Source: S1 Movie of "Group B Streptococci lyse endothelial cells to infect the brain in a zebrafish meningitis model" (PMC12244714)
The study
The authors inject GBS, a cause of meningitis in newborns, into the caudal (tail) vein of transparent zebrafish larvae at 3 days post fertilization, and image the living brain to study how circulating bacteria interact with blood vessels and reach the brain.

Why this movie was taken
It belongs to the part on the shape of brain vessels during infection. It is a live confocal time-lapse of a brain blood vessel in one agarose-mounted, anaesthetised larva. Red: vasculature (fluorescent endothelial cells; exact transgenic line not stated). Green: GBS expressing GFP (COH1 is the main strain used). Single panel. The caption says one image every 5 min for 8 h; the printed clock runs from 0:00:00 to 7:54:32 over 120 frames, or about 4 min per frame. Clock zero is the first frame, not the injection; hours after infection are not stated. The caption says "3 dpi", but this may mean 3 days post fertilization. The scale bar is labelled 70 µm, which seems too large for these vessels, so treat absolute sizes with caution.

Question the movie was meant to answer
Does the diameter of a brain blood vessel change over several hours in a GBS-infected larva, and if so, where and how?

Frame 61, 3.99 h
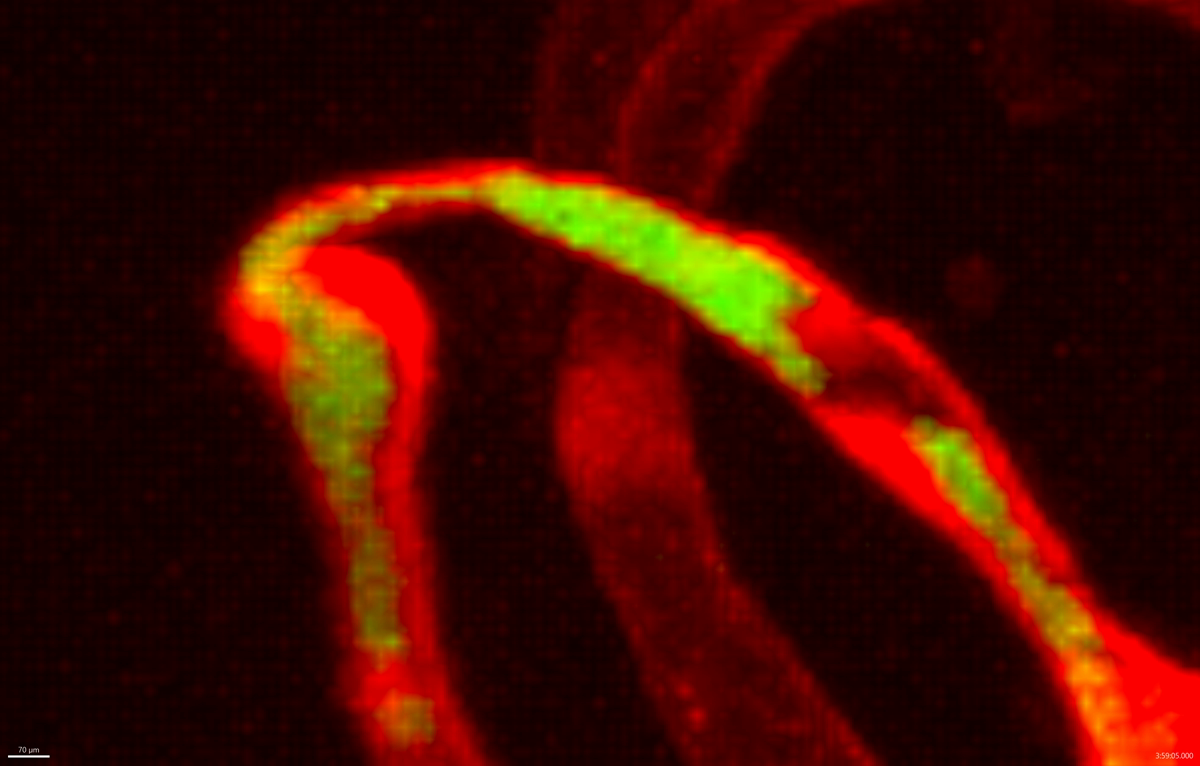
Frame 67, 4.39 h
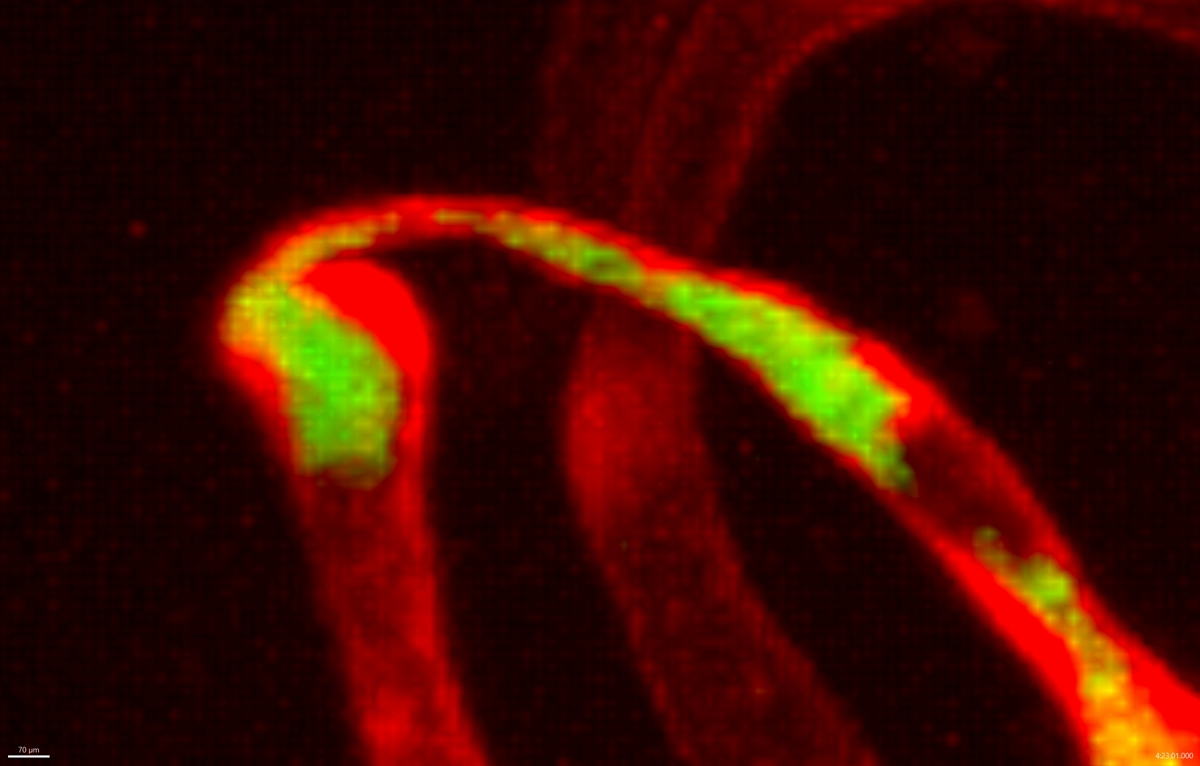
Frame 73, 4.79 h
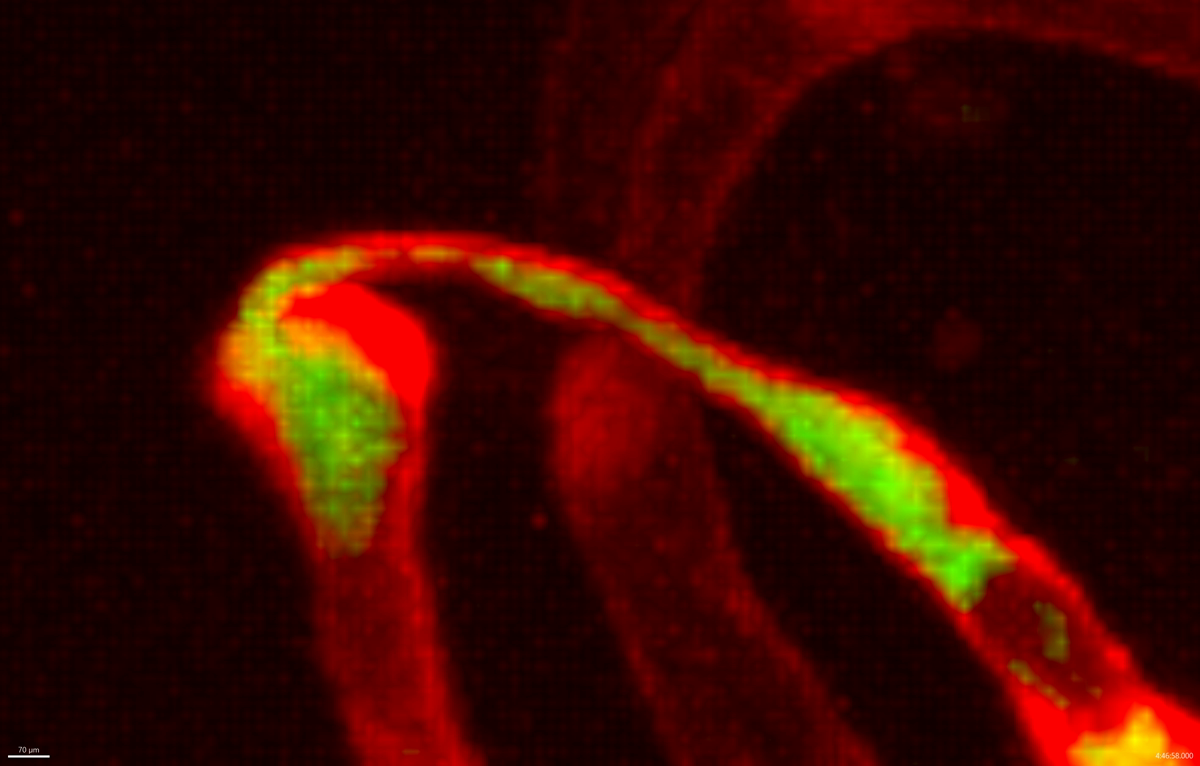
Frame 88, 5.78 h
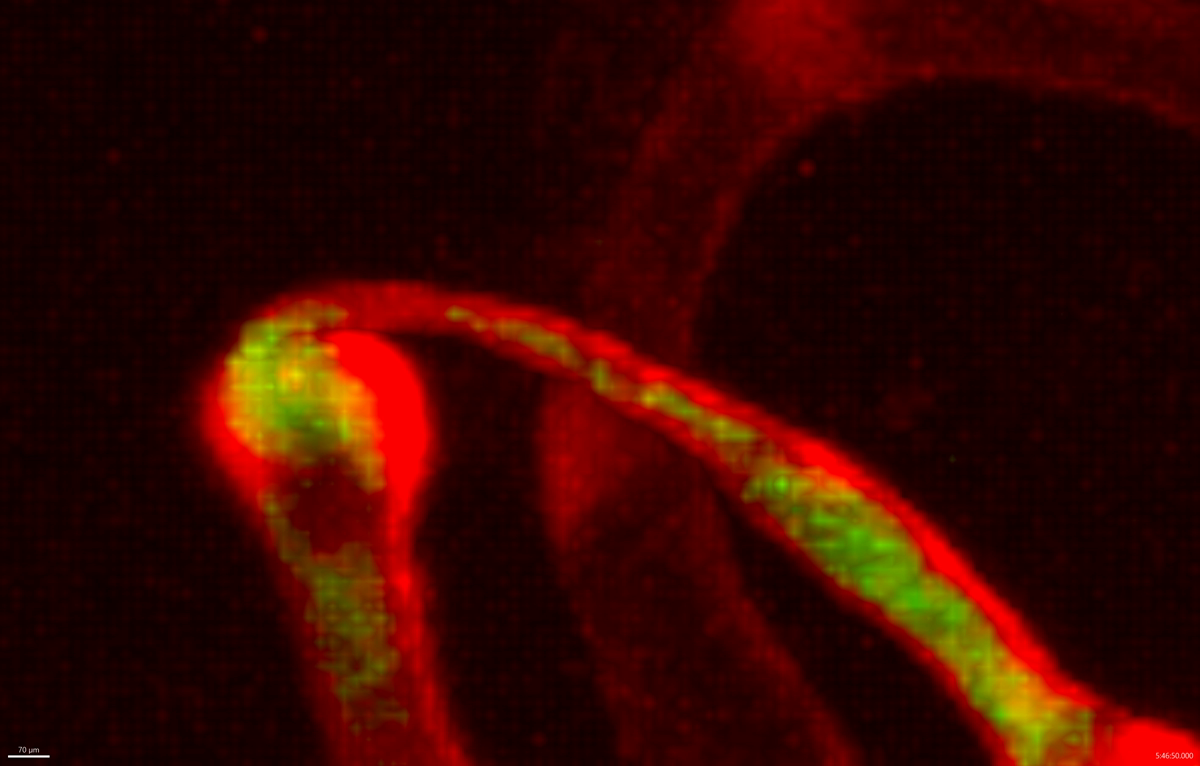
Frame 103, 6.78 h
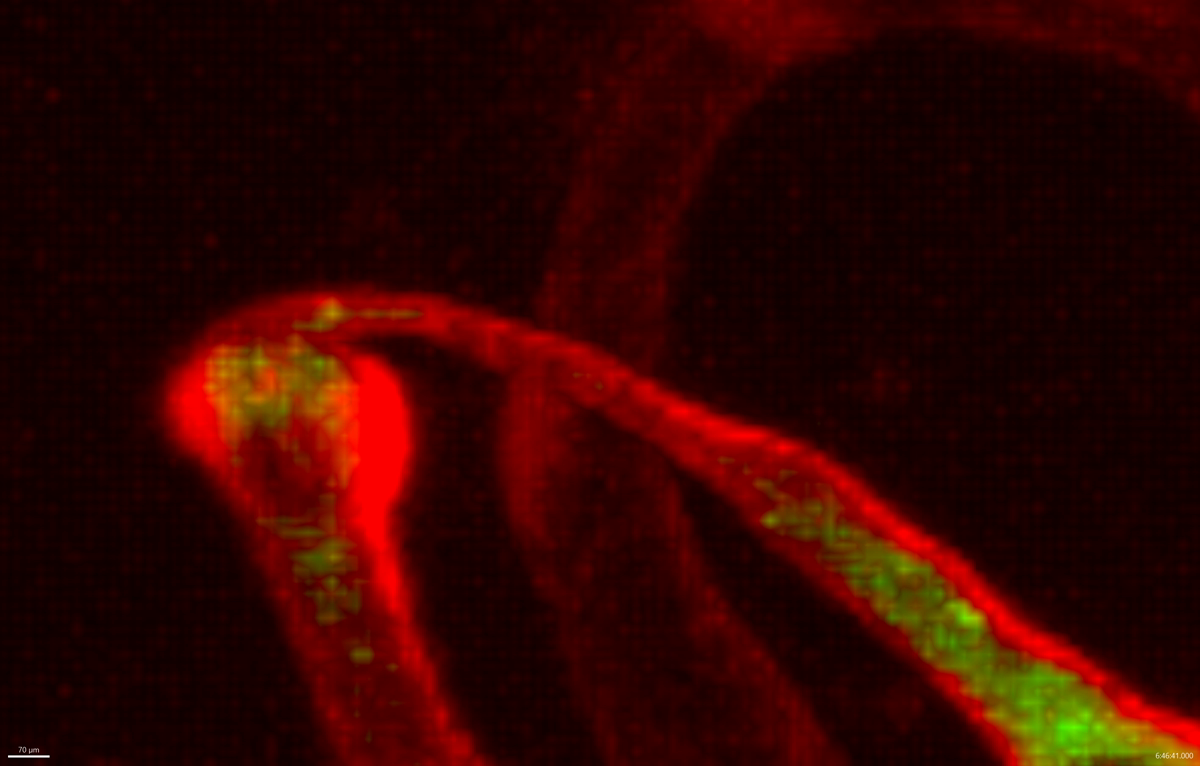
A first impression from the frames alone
Crown and neck stay narrow after most of the bacteria have left. Seen: the crown starts as a wide open tube (0.00 h). It is filled by GBS around 3.1-3.3 h, thins to a narrow neck by about 4.8 h, and stays thin to 7.91 h even though its GFP thread is mostly gone by about 6.1 h. Sparse GFP streaks (7.51-7.84 h) show that it still admits bacteria. Over the same period the arm stays wide and the bend swollen. A plug or wall-bound bacteria would not need to leave the segment thin once they had gone. Inference: loss of distending pressure behind the downstream plug, sustained wall or mural-cell constriction, endothelial remodelling after low flow, or lengthwise stretch. Narrowing that outlasts bacterial occupancy could reduce brain perfusion beyond the clogged site.

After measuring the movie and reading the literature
Infected brain vessel stays narrow after bacteria thin out
In one brain vessel of one fish larva, a stretch that bacteria had filled shrank to about a third of its width and stayed narrow for about two more hours after almost no bacteria could be seen there, while a bacterial plug remained further along.

This rests on one vessel in one larva. The file has no depth, flow or cell-type information and no uninfected movie, so the tests that would name a cause cannot be run.

What the reader saw is real. The crown of the arching vessel starts about 145 px wide, falls to about 45 px, and in the last two hours is below half its starting width in 32 of 32 frames by two thresholds. In 25 of those 32 frames the crown is almost free of bacterial signal; in the other seven a thin streak passes. Bacteria in the arm stay bright, so fading alone is not the reason. A neighbouring vessel does not narrow. The crown may re-open very slightly, by 3-5 px per hour.

The implied order needs correcting. The crown does not wait for the bacteria to leave: at every one of 44 measured positions, bacteria were still present when half of the width was lost. Before that, a bright red body, probably part of an endothelial cell, left the crown and slid down the arm. Narrowing followed in two steps, crown first (about 3 h) and neck later (4-4.8 h). The arm, where the bacterial mass settled, ended wider than it began.

My preferred reading is reduced flow with endothelial rearrangement. Beads lodged in zebrafish brain vessels are known to make blocked segments narrow and then regress, and endothelial cells leave pruning segments (PMC3419171). The evidence here is only consistent with that. The red body also passed the distal arm without narrowing it; the drop in red signal does not prove lost wall; and the thin crown still let bacteria through. Recoil or pressure loss, active constriction, a flattened tube and anaesthesia remain possible. Overall lengthening was only about 6% by hand-placed points, too small to explain the change.

The paper already reports constriction beside microcolonies at 20 h, and in Fig 7A the narrow stretch is free of bacteria. It uses this movie only for dilation (Fig 7D). What is left as new is timing: narrowing begins while bacteria are present and lasts about two hours after they thin out locally. A study of mycobacteria in the same organ saw flow return after detachment (PMC12431238). Here the downstream plug never leaves, so the movie does not show narrowing that outlasts the obstruction itself. It is a modest new case of a known kind.

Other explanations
1. Passive recoil or deflation after the stretching mass moved on, or pressure loss, without remodelling (25%). For: width broadly tracks the plug and widens again near it. Against: the crown was about 145 px wide before any GFP, so recoil alone should return there; pressure loss is not excluded because flow is unknown.

2. Active constriction by mural cells or inflammation (15%). For: the paper reports constriction beside microcolonies (Fig 7C) and NFκB in 18 of 18 infected vessels (Fig 6B); vasospasm occurs in meningitis (PMC4295158). Against: two-step order along the vessel; no marker here. Unchanged endothelial F-actin intensity (Fig 5E) says nothing about mural cells.

3. Lengthwise stretch (5%). Against: bend-to-junction chord, placed by hand, is 934-989 px over frames 28-120, at most about 6%, too little for a threefold width loss. Local stretch is not excluded.

4. Flattening seen edge-on, depth loss or dimming (6%). Against: three thresholds agree; the background vessel stays wide although dim. Needs z.

5. Anaesthesia or mounting (4%). For: tricaine increased vessel collapse in zebrafish larvae (PMC3419171). Against: neighbouring vessels do not narrow. No mock-infected movie.

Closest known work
Nearest: PMC12244714 (source; passages opened): constriction next to GBS microcolonies in the same model, at one time point. Left as new: the time order and about 2 h of persistence in one vessel.

PMC3419171 (opened, passages): same organ and species; bead obstruction or low flow narrows and prunes brain vessels, flow drop precedes diameter fall by 142 min, endothelial cells migrate away. Differs: beads or development, not infection.

PMC4401649 (opened, passages): nuclei and cell bodies leave pruning segments, before or after lumen collapse. Differs: subintestinal vein, no infection.

PMC12431238 (opened, passages): mycobacterial microcolonies dilate and transiently block zebrafish brain vessels; flow returns after detachment. Differs: no lasting narrowing in the passages read.

PMC4295158 (opened, passages): review of vasospasm in meningitis; no live cell view.

PMC4401640, PMC3795766, PMC8318303: seen in searches, not opened.

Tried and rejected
Repeated or spliced frames: none (minimum frame difference 3.1, median 4.35). Bleaching as the sole cause of GFP loss: rejected. Lengthwise stretch: tested, at most about 6% by hand-placed points. Loss of wall material from integrated red: withdrawn as evidence. Smooth wave: weakened to a two-step order. Red body as the only cause of early crown width: rejected, since width was still about 120-150 px at frames 36-41. Red body passage as sufficient for narrowing: rejected (distal arm stays wide). Not used: widths at x=520-690 early and about 540-640 late (crossing vessel), x<450 late (bend overlap), pre-infection values at x=700-720, peak widths at x=500-510 and 700-715 (partly inflated by the crossing vessel), arm half-fall times at x=860-900 and isolated minima of 50-60 px at x=800-840 around frames 97-104 (threshold failures in dim red), half-peak limb and background widths late in the movie, early background widths at y=500.

